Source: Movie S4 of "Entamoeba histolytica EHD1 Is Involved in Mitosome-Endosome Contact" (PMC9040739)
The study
The authors work on trophozoites of the parasitic amoeba Entamoeba histolytica. They tag EHD1, a protein with a C-terminal EH domain, and examine where it is in the cell and what it does, using fixed-cell staining, electron microscopy, biochemistry and live imaging.

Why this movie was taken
It is part of the endocytosis assays. Live trophozoites expressing GFP-EHD1 (green) were placed in a glass-bottom dish, and the medium was replaced with medium containing Alexa Fluor 568-transferrin (red), a substrate used for receptor-mediated endocytosis. Filming on a confocal microscope at about 35°C began immediately after addition. Red therefore marks the labelled medium and any of it taken into cells. Single merged panel, 49 frames. No clock is printed and the frame interval is not given; the methods say live imaging ran for up to 30 min. The caption gives no length for the yellow scale bar. A companion movie used red dextran instead; the file order and caption point to transferrin here.

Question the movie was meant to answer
Where is GFP-EHD1 in living trophozoites while they are in labelled transferrin, and does its distribution change over time?

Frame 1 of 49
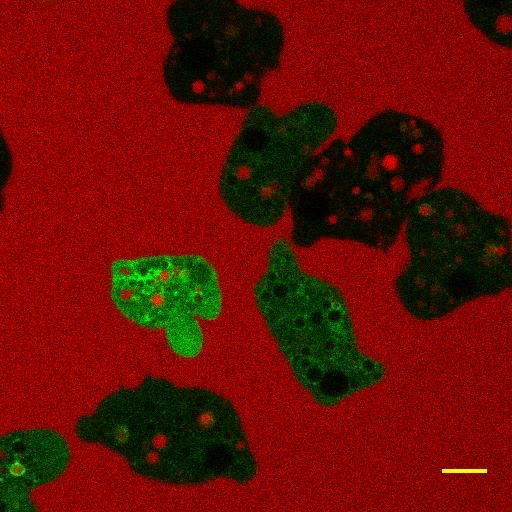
These are motile Entamoeba trophozoites, which feed by continuously engulfing medium and sorting it through a changing set of endosomes and vacuoles. EHD proteins in other eukaryotes are dynamin-like ATPases that assemble on membranes, bend them and help cut carriers free, often during recycling. The experiment asks which membranes GFP-EHD1 joins as transferrin moves inward.

Uptake is already under way: most cells hold transferrin-filled vesicles, some brighter than the surrounding medium, so the cells have probably concentrated the cargo. The elongated central cell is an exception, with mostly unlabelled vacuoles that either predate the label or have not yet fused with incoming endosomes. The largest dark bodies could be nuclei or big vacuoles.

GFP-EHD1 has a diffuse cytosolic pool plus a membrane-associated one. It rings a transferrin vesicle in the cell at the lower left edge, and some other loaded vesicles carry a fainter rim, but many have none, suggesting that EHD1 marks only certain stages. The strongest expresser shows GFP-EHD1 between and around crowded vacuoles, while its blunt protrusion, probably a pseudopod, is evenly filled and free of vesicles. Expression varies widely between cells, so weak rims may go undetected in dim ones. No cell shows clear enrichment along its plasma membrane.

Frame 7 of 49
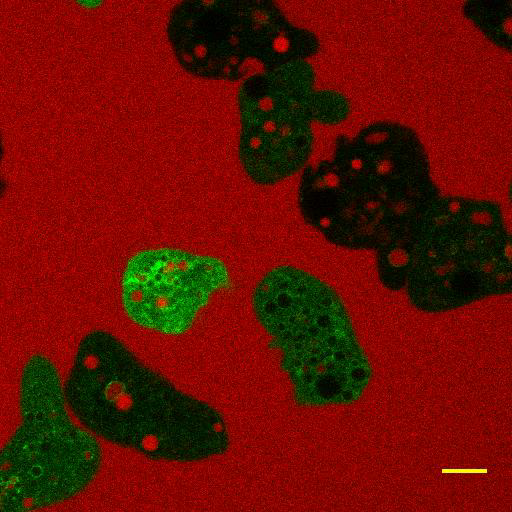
GFP-EHD1 is selective among endosomes and its rings change over time. In the elongated lower cell, it surrounds a large transferrin-containing vacuole from the next frame onward. By mid-interval a ringed vacuole sits deeper in the cell, beside a brighter one without a rim, and they stay close together. Both compartments share one cytoplasm, so expression level cannot explain the difference. EHD1 may join a newer or remodelling endosome, but contact alone does not show fusion or fission. The neighbour at the lower left loses its bright ring early, through EHD1 release or movement out of focus, and later shows a rim around a vacuole with little transferrin, so visible cargo is not required.

The central cell now has a few small transferrin vesicles among many unlabelled ones, so label is reaching it slowly. The moderately expressing cell near the top pushes out a smooth, vesicle-free, probably bleb-like lobe late on; GFP-EHD1 fills it evenly without edge enrichment.

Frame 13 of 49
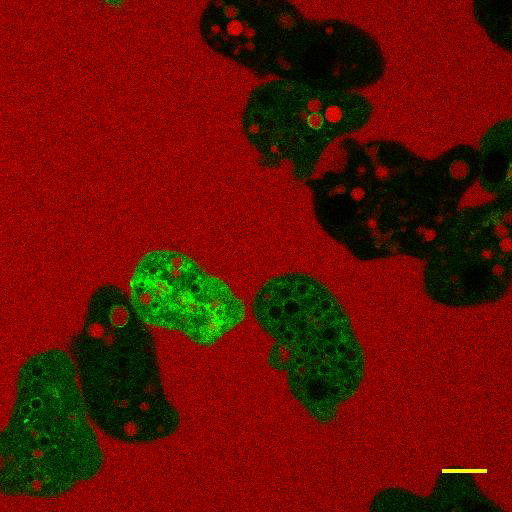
GFP-EHD1 is recruited to an existing internal compartment while its neighbours stay bare. In the moderately expressing cell near the top, EHD1 gathers as a small patch within a cluster of transferrin vesicles around frame 11, then becomes a ring by frame 12 and a stronger one by frame 13. The adjacent, brighter vesicle remains unringed. Patch-to-ring growth suggests assembly from the cytosolic pool, although a vesicle rotating or rising into focus could contribute.

The elongated lower cell keeps its ring throughout as the vacuole travels toward one end, so EHD1 can persist on a moving endosome rather than only flash on at a scission event. Its transferrin-bright companion still lacks a rim.

The central cell curls a thin fold of cytoplasm around medium, probably a macropinocytic cup, without clear EHD1 enrichment; closure is not resolved. The strongest expresser extends a lobe that vesicles then enter, including one with an EHD1 rim, before the lobe broadens into the cell body.

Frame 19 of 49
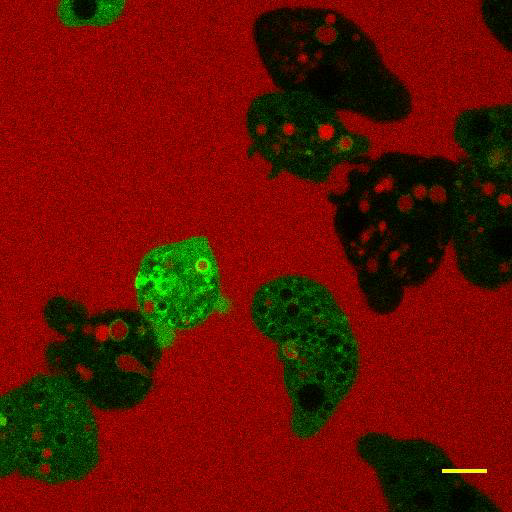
GFP-EHD1 now appears on what is probably a freshly formed macropinosome. In the central cell, the medium held by the curled cytoplasmic fold is drawn into the cell outline, and around frames 17–19 it becomes a small transferrin-containing vacuole with an irregular EHD1 rim. The earlier fold had no clear enrichment, so recruitment probably comes during or after closure, although one optical plane cannot prove sealing.

The elongated lower cell rounds up and puts out lobes while its ringed vacuole persists. Near its edge, a second medium-filled compartment lengthens without a clear rim through frame 18, then shows a faint one at frame 19, when its narrow end points to the cell surface. It may still be open there.

GFP-EHD1 also gathers at one spot on the edge of the strongest expresser. Traceable there since about frame 11, the patch is about twice as bright as the rest of the cell margin by frames 14–19 and extends inward among vesicles. The margin faces medium with no visible transferrin aggregate, so neither neighbour contact nor clumped cargo seems needed. It could be a plasma-membrane domain or vesicles crowded beneath it.

In the moderate expresser, the ring becomes patchy, fades around frame 17, and a ringed vesicle reappears nearer the protrusion. If it is the same one, it probably left focus rather than shed EHD1.

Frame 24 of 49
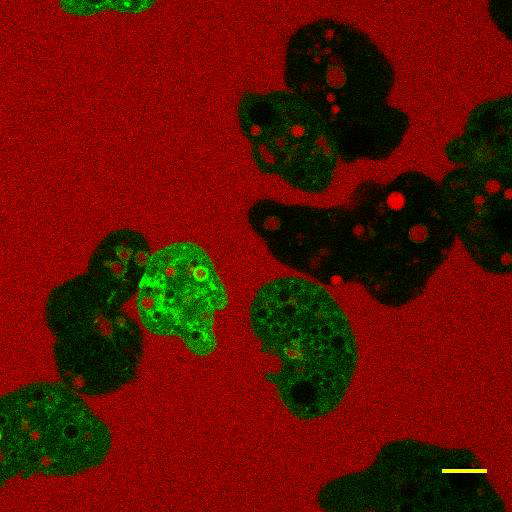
The moderate expresser takes in a pocket of medium, and GFP-EHD1 stays off it at first. Folds raised around frames 18–20 hold an open pocket, which by frame 21 lies inside the cell outline as a slit-shaped compartment with transferrin at about 0.8 of the medium's level. Its margin is no richer in EHD1 than the cytosol through frame 24, so EHD1 does not seem to drive cup closure. The same cell's earlier ring peaks around frames 20–21, then blurs and disappears, through release or focus loss.

In the elongated lower cell, the large irregular compartment strengthens its EHD1 edge at frame 20 and tapers into an EHD1-lined tail that runs to the cell surface through frame 23, perhaps a closing neck. It then looks smaller as the cell pours into a new lobe, where a cluster of EHD1-rimmed transferrin vesicles lies by frame 24, with short EHD1 streaks near the neck. EHD proteins tubulate membrane in other systems (PMC9741607), so the streaks could be tubules, but stretched or edge-on vacuoles could look similar.

The dim cell beside the moderate expresser extends a long pseudopod; its brightest transferrin vacuole stays bare while a less bright one keeps a faint rim, so EHD1 does not simply track cargo load. The central cell opens another probable macropinocytic cup near its rimmed vacuole, again without clear EHD1 enrichment.

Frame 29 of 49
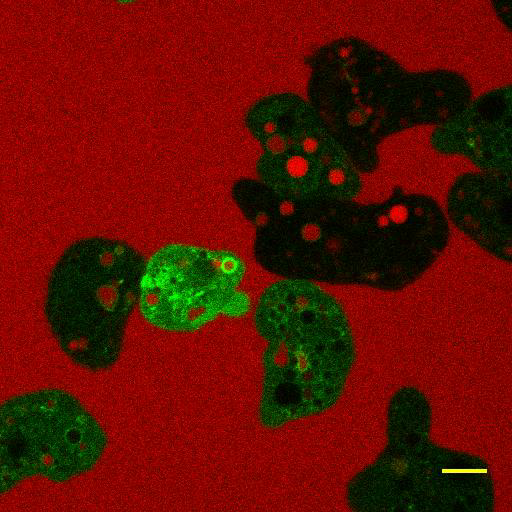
The central cell closes its macropinocytic cup, or nearly does, and GFP-EHD1 is still absent from it. The cup deepens through frame 26, and from frame 27 the medium lies inside the cell outline; its margin is no richer in EHD1 than the cytosol through frame 29, while the older macropinosome beside it keeps its coat. One plane still cannot prove sealing.

The moderate expresser is further along the same course. Its slit-shaped pocket, internal since frame 21, stays bare through frame 27, rounds up, and gains a faint EHD1 rim at frames 28–29. Nearby, a different, hazily rimmed vacuole at frame 25 becomes larger and about 1.5 times as bright as the medium by frame 28, with no rim. Its size and brightness rise together, so it probably came into focus, although fusion or maturation with EHD1 loss could also contribute.

In the dark cell above, a large EHD1-rimmed vacuole persists, and from about frame 26 a thin EHD1 thread leads toward it, with small transferrin vesicles along its line. It may be a tubule, but attachment is not resolved.

The strongest expresser's ring blurs at frames 26–27 but returns by frame 28 near the cell edge, so focus loss is likelier than shedding; its separate EHD1 patch at the opposite margin persists. The lowest cell extends a pseudopod that GFP-EHD1 fills evenly.

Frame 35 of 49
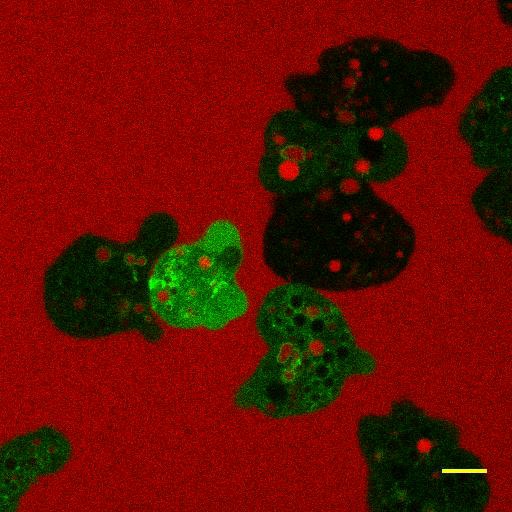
Two macropinosomes followed from their cups now acquire EHD1, the clearest support so far for recruitment after cup formation. In the moderate expresser, the pocket internal since frame 21 becomes oval, and its rim rises from faint at frame 29 to about 1.5 times the cytosol by frame 33, brightest on one side by frame 35. In the central cell, the newer compartment, bare at frame 29, gains an irregular rim around frames 33–35 while its section shrinks by about a fifth. Both gain EHD1 several frames after becoming internal. Bright EHD1 patches lie between the central cell's two macropinosomes, perhaps where membranes are docking or being remodelled, while transferrin-rich vacuoles in both cells stay bare.

The moderate expresser also pushes out a pseudopod; two loaded vacuoles enter first, then the large dark body, carried by cytoplasmic flow.

The dark cell above keeps its EHD1 thread, still aligned with the rimmed vacuole and running between it and small transferrin vesicles, so a tubule is likelier than chance alignment. The dark cell below folds over a pocket of medium, which narrows and disappears by frame 34, probably by macropinocytosis, though it could have reopened.

The strongest expresser's ring gives way from frame 31 to a bright transferrin vesicle with EHD1 only as a crescent on one side; this could be partial release or a different vesicle.

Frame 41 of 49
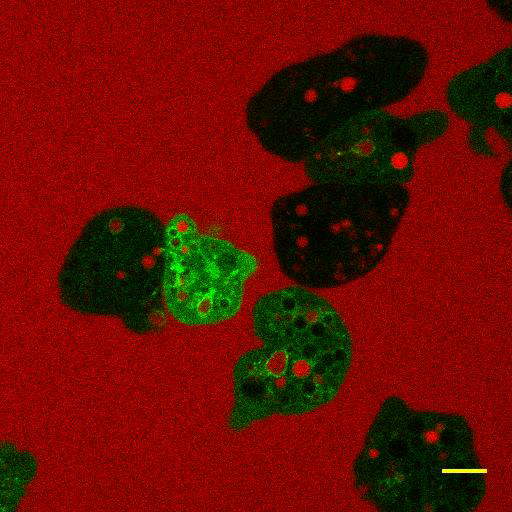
GFP-EHD1 now extends from a coated macropinosome onto what is probably a membrane tubule, the strongest sign yet that it acts where endosomes are remodelled. In the moderate expresser, the compartment traced from the cup of frames 18–21 rounds up, and from frames 36–37 a thin EHD1 tail runs from one side toward small transferrin vesicles. It persists through frame 41, when a brighter spot sits along it. The macropinosome's section falls by about 40% over frames 38–41 while its transferrin changes little. Export of membrane and fluid would fit, and macropinosomes in other cells recycle membrane through tubules (PMC8325962), but slow drift out of focus could look the same; no scission or fusion is resolved. The bright, bare vacuole beside it fades over frames 37–39, probably leaving focus.

In the central cell, the newer macropinosome's irregular coat becomes a strong, nearly continuous ring by frames 40–41. Its section jumps about 1.5-fold between frames 39 and 40 just as the older rimmed one ceases to be distinct, which fits fusion of the two, though a focus shift is possible. The adjacent transferrin-rich vacuole brightens to about 1.2 times the medium but gains no more EHD1 than unlabelled vacuoles have.

The cell at the right edge curls an arm around medium, probably a macropinocytic cup, again without EHD1 enrichment. The strongest expresser's edge patch fades around frame 39.

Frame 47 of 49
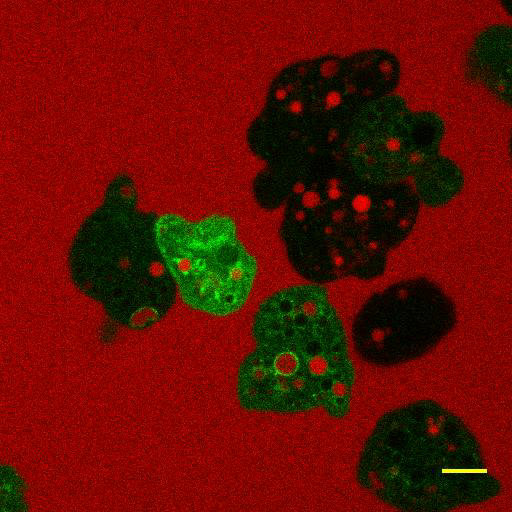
The central cell's newer macropinosome matures in shape while keeping its EHD1 coat. It is pear-shaped through frame 43 and nearly circular from frame 44, probably as membrane tension evens out, with a continuous rim through frame 47. Its transferrin stays at about 0.9 of the medium's level, while its bare neighbour holds about 1.2 times the medium. This fits EHD1 marking younger vacuoles before cargo is concentrated, though the neighbour was never seen losing a coat. From about frame 44, an EHD1 streak runs from the coat toward a small transferrin vesicle that carries its own faint rim, perhaps another tubule.

In the moderate expresser, the EHD1 tail breaks up into a blurred patch and spots over frames 43–46, then vanishes with the ring. Scission or disassembly could do this, but so could focus loss, because the cell is pushing out a new EHD1-even lobe.

The formerly elongated lower cell, now pressed against the strongest expresser, sharpens a ring on a vacuole near its edge by frames 44–45; the vacuole then flattens without losing its coat, while a faintly rimmed vacuole travels into its new lobe. The strongest expresser's own ring fades after frame 45 as its cytoplasm surges forward.

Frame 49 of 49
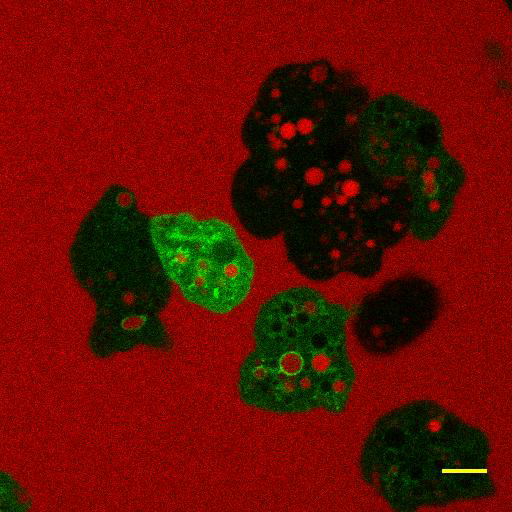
GFP-EHD1 ends the movie still selective and still moving between endosomes. In the central cell, the newer macropinosome keeps its continuous ring, while the transferrin-rich neighbour stays bare. The EHD1 streak still runs from the coat toward the small transferrin vesicle nearby, whose own rim is clearer by frame 49, through recruitment or a shift into focus. A tubule linking or approaching the two would explain it, but no exchange of contents is resolved.

In the formerly elongated lower cell, the rimmed vacuole is drawn out at frame 48, then becomes a smoother oval with about 40% less section as lobes spread around it. Its transferrin stays at about 0.8 of the medium's level, so it is not visibly concentrating cargo; it may be losing membrane and fluid together, or simply be cut at another level.

The moderate expresser carries several loaded vesicles into its new lobe, where EHD1 edges part of a touching pair by frame 49. They may be docking or fusing; mixing is not resolved.

Across the movie, EHD1 repeatedly coats vacuoles after probable macropinocytic uptake, most clearly in two compartments followed from cup to coat, without clear enrichment at open cups. Its role in fusion, fission or recycling remains unproven here.

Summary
Entamoeba trophozoites take in medium by folding cytoplasm around it, then sort the contents through endosomes that GFP-EHD1 joins selectively. Times are frame numbers, because the interval is unknown. At frame 1 most cells already held transferrin vesicles, while the central cell had mainly unlabelled vacuoles. GFP-EHD1 was diffuse in the cytosol, with rings on some vesicles.

Two cells gave complete sequences. In the central cell, a fold around medium (frame 13) became a rimmed vacuole by frames 17–19. A second cup (24–26) became an apparently internal, bare compartment by frames 27–29, gained an irregular rim at 33–35 and a nearly continuous ring by 40–41, growing about 1.5-fold at frames 39–40 as the older coated one disappeared. It rounded up by frame 44 and kept its coat to the end.

In the moderate expresser, EHD1 grew from patch to ring on one vesicle (11–13). Separately, a cup closed around frame 21, stayed bare until frame 27, gained a rim at 28–33, and extended an EHD1 tail (37–43). Throughout, cells crawled and carried vesicles into new lobes, which EHD1 filled evenly.

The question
Largely answered for place, partly for order. GFP-EHD1 is in the cytosol and on a changing subset of endosomes, including transferrin-containing ones and some with little transferrin. It was not clearly enriched at open cups or along most of the plasma membrane. The exception is one edge patch in the strongest expresser (about frames 11–38), roughly twice as bright as the rest of its margin, with no visible transferrin aggregate; it may be a membrane domain or crowded vesicles. Rings appear (11–13, 17–19, 28–35), persist on moving vacuoles (7–23) and extend into a tail (37–43). Recruitment several frames after a macropinosome becomes internal is the best-supported change. Loss of EHD1 is less certain, since vacuoles leave the single optical plane. The movie does not establish when cups seal, real timing, or whether EHD1 acts in fusion, fission or recycling. Expression level also limits detection of faint rims.

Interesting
1. Coated macropinosomes hold transferrin at about 0.7–0.9 of the medium's level, while bright bare neighbours reach 1.2–1.6 times it (frames 28–49). EHD1 may mark a stage before cargo is concentrated. Fairly confident of the pattern, not the order. Test: pulse-chase with volumetric tracking of individual vacuoles, plus early and late endosome markers.

2. An EHD1 tail joins a coated macropinosome to small transferrin vesicles, then breaks into spots (37–46). Similar EHD1 threads lie beside coated vacuoles in the dark upper cell (26–36) and the central cell (44–49). They may be recycling or delivery tubules. Moderately confident they are tubules; low confidence in scission. Test: faster volumetric imaging with a membrane dye, correlative electron microscopy, and an ATPase-defective EHD1.

3. New macropinosomes never exceed the medium's transferrin level, and many older vacuoles in the central cell stay unlabelled to the end. Visible uptake may thus be largely fluid-phase. EHD1 also rings vacuoles in the companion dextran movie, so transferrin is not required. Fairly confident of the pattern, less of the cause. Test: co-uptake of dextran, competition with unlabelled transferrin, and longer chases with lysosomal markers.

4. The strongest expresser's edge patch resembles the EHD1 wedge beneath surface-bound transferrin aggregates in another companion movie, but here no aggregate is seen. Confident of the patch, not its nature. Test: membrane dye, z-stacks and lower expression.

